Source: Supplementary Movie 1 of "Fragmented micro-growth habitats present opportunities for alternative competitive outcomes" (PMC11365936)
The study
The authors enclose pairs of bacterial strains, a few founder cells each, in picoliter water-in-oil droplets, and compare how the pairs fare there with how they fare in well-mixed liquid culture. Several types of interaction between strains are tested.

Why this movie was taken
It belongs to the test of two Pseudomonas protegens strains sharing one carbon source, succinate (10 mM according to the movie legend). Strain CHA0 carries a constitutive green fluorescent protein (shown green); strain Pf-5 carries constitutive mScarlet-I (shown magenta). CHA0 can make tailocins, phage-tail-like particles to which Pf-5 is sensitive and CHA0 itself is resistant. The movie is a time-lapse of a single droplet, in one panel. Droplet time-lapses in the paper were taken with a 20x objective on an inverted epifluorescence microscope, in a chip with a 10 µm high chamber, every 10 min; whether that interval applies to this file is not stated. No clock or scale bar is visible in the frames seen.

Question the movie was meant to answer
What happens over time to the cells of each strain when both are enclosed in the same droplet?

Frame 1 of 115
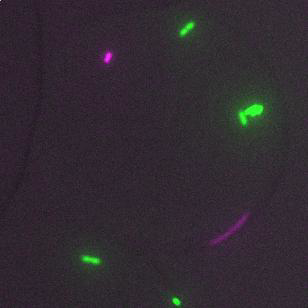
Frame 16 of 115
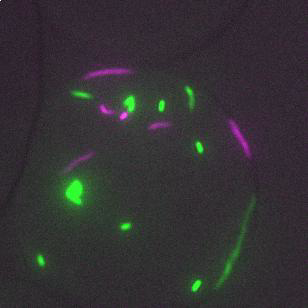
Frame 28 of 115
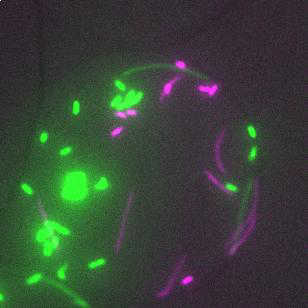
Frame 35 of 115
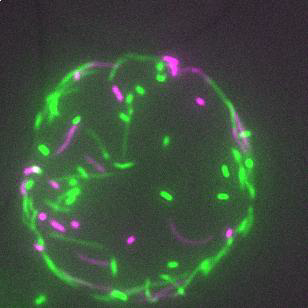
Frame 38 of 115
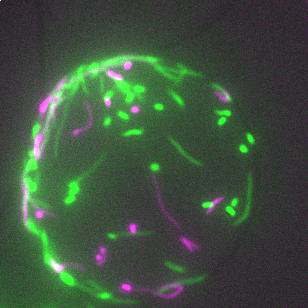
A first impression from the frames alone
Tailocin-sensitive Pf-5 grows through about five doublings and reaches starvation without visible collapse. Seen: Pf-5 rises from about two cells to roughly sixty-five to ninety beside CHA0, with no pool of released mScarlet-I. Established: uninduced CHA0 rarely makes tailocins, and one bursting cell can kill many Pf-5 cells. Inference: the fate of Pf-5 may depend on whether a rare CHA0 burst happens at all, and whether it happens early enough. Droplets would then split into all-or-none outcomes that a mixed culture averages away. Absence, lateness and ineffectiveness of tailocins cannot be separated here.

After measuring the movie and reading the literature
Sensitive bacteria spared in one shared droplet
In one of the two main droplets filmed, toxin-sensitive bacteria grew from about two to about eighty and were not wiped out, while in the other they all burst; the paper already reports that such bursting is seen in only about 0.5% of mixed droplets.

What cannot be tested comes first: neither movie has a tailocin reporter or mutant, so why Pf-5 survives in Movie 1 is inferred. The film is one droplet.

The growth is real. Pf-5 rises from 2 objects to about 79 and stays near 76 at the end. By number this is at least 5.3 doublings, by area or intensity 4 to 5. No nine-frame stretch after frame 30 loses more than 8% of Pf-5 area. Red light between the cells climbs slowly, as does green. Synthetic lysis of 5 to 10% of Pf-5 would add about 4 to 8 levels of haze; the plateau rise is about 4, so a small loss remains possible. A brief haze rise during growth, frames 42-50, falls back and accompanies rising Pf-5 number. A late loss of about 19% in Pf-5 intensity is unexplained. The plateau near frame 77 fits nutrient exhaustion, which the movie does not show directly.

The measurement sees lysis where it occurs. In the one lysing droplet, Movie 2, Pf-5 objects go from 54 at frame 46 to 1 at frame 54 with a large red pool, while CHA0 continues. A cropped mixed neighbour keeps bright Pf-5 to frame 90, then leaves the view.

In that lysing droplet, Pf-5 swimming streaks nearly stop between frames 43 and 44, 40 of 157 objects before and 2 of 163 after, while CHA0 swims on (57 of 151). Most release comes later, though haze begins to rise at once. In Movie 1, Pf-5 streaks are present in 80 of 80 frames from 36 on, which argues against a droplet-wide hit there. This rests on one droplet each way.

The simplest explanation is that no effective tailocin release took place. The source paper says this in general: activation is rare, about 0.5% of mixed droplets show Pf-5 lysis, and bulk culture masks it. Figure 5d sets non-lysed, partly lysed and fully lysed droplets side by side. The nearest other paper opened reports, for the same pair, under 1% uninduced production and about 17.6 Pf-5 killed per CHA0 burst. Random toxin switching deciding competition at small cell number is known for colicin E2.

A strict all-or-none split is too strong, since partial lysis is shown and most droplets lie on a continuum. Burst timing and founder number are untested. The authors only assume tailocins. The main text cites Movie 1 for lysis, yet it shows none. The finding is ordinary and already in the source paper.

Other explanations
(1) Tailocins released too late or too few to matter. For: single CHA0 lysis was not scored; up to 5-10% Pf-5 loss at the plateau is allowed. Against: number steady, streaks continue. About 6%.
(2) Released but this Pf-5 is resistant. For: no test possible here. Against: the Pf-5 in Movie 2 lyses fully. About 3%.
(3) Trickle or partial killing masked by growth. For: red haze bump at frames 42-50 and late residual. Against: number rises, green haze moves too, bump falls back. About 5%.
(4) Artefact of display, drift or focus. Against: Movie 2 positive control, synthetic sensitivity. Under 1%.
(5) For Movie 2, another killer, for example the CHA0 siphovirus to which Pf-5 is reported sensitive. The authors only assume tailocins. This weakens the contrast, not the survival seen.

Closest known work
Nearest: PMC11365936 (the source, opened): same strains and droplets, non-lysed class plotted, rare lysis as the explanation. Nothing about Movie 1 itself is left as new; only burst timing and founder number are untested there.
PMC7815802 (opened): same pair; under 1% uninduced production; 17.6 Pf-5 killed per CHA0 burst; mutants implicate tailocin #1; limited gain in bulk. Differs: no droplets. A search of it for 'motil' and 'depolar' gave no passage.
PMC5411026 (opened in passages): random colicin E2 switching at small cell number decides among several colony outcomes. Different toxin and setting.
Abstracts only: PMC9213528 (O-antigen and Pf-5 sensitivity), PMC7055308 (timing of colicin release), PMC12694933 and PMC6116203 (R-pyocins depolarise the target membrane).

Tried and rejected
First measurement script returned nothing, replaced. Red haze as a released pool in Movie 1: not diagnostic, since green drifts too. Area as a lysis measure: failed the synthetic test. Swelling of Pf-5 in Movie 2: too weak, withdrawn. Neighbour of Movie 1 as a second mixed droplet: nearly only green, so not usable. Movie 1 as the top row of Fig. 5d: seems not, since that droplet has far fewer cells at 6.5-8 h. Single CHA0 bursts were not scored.

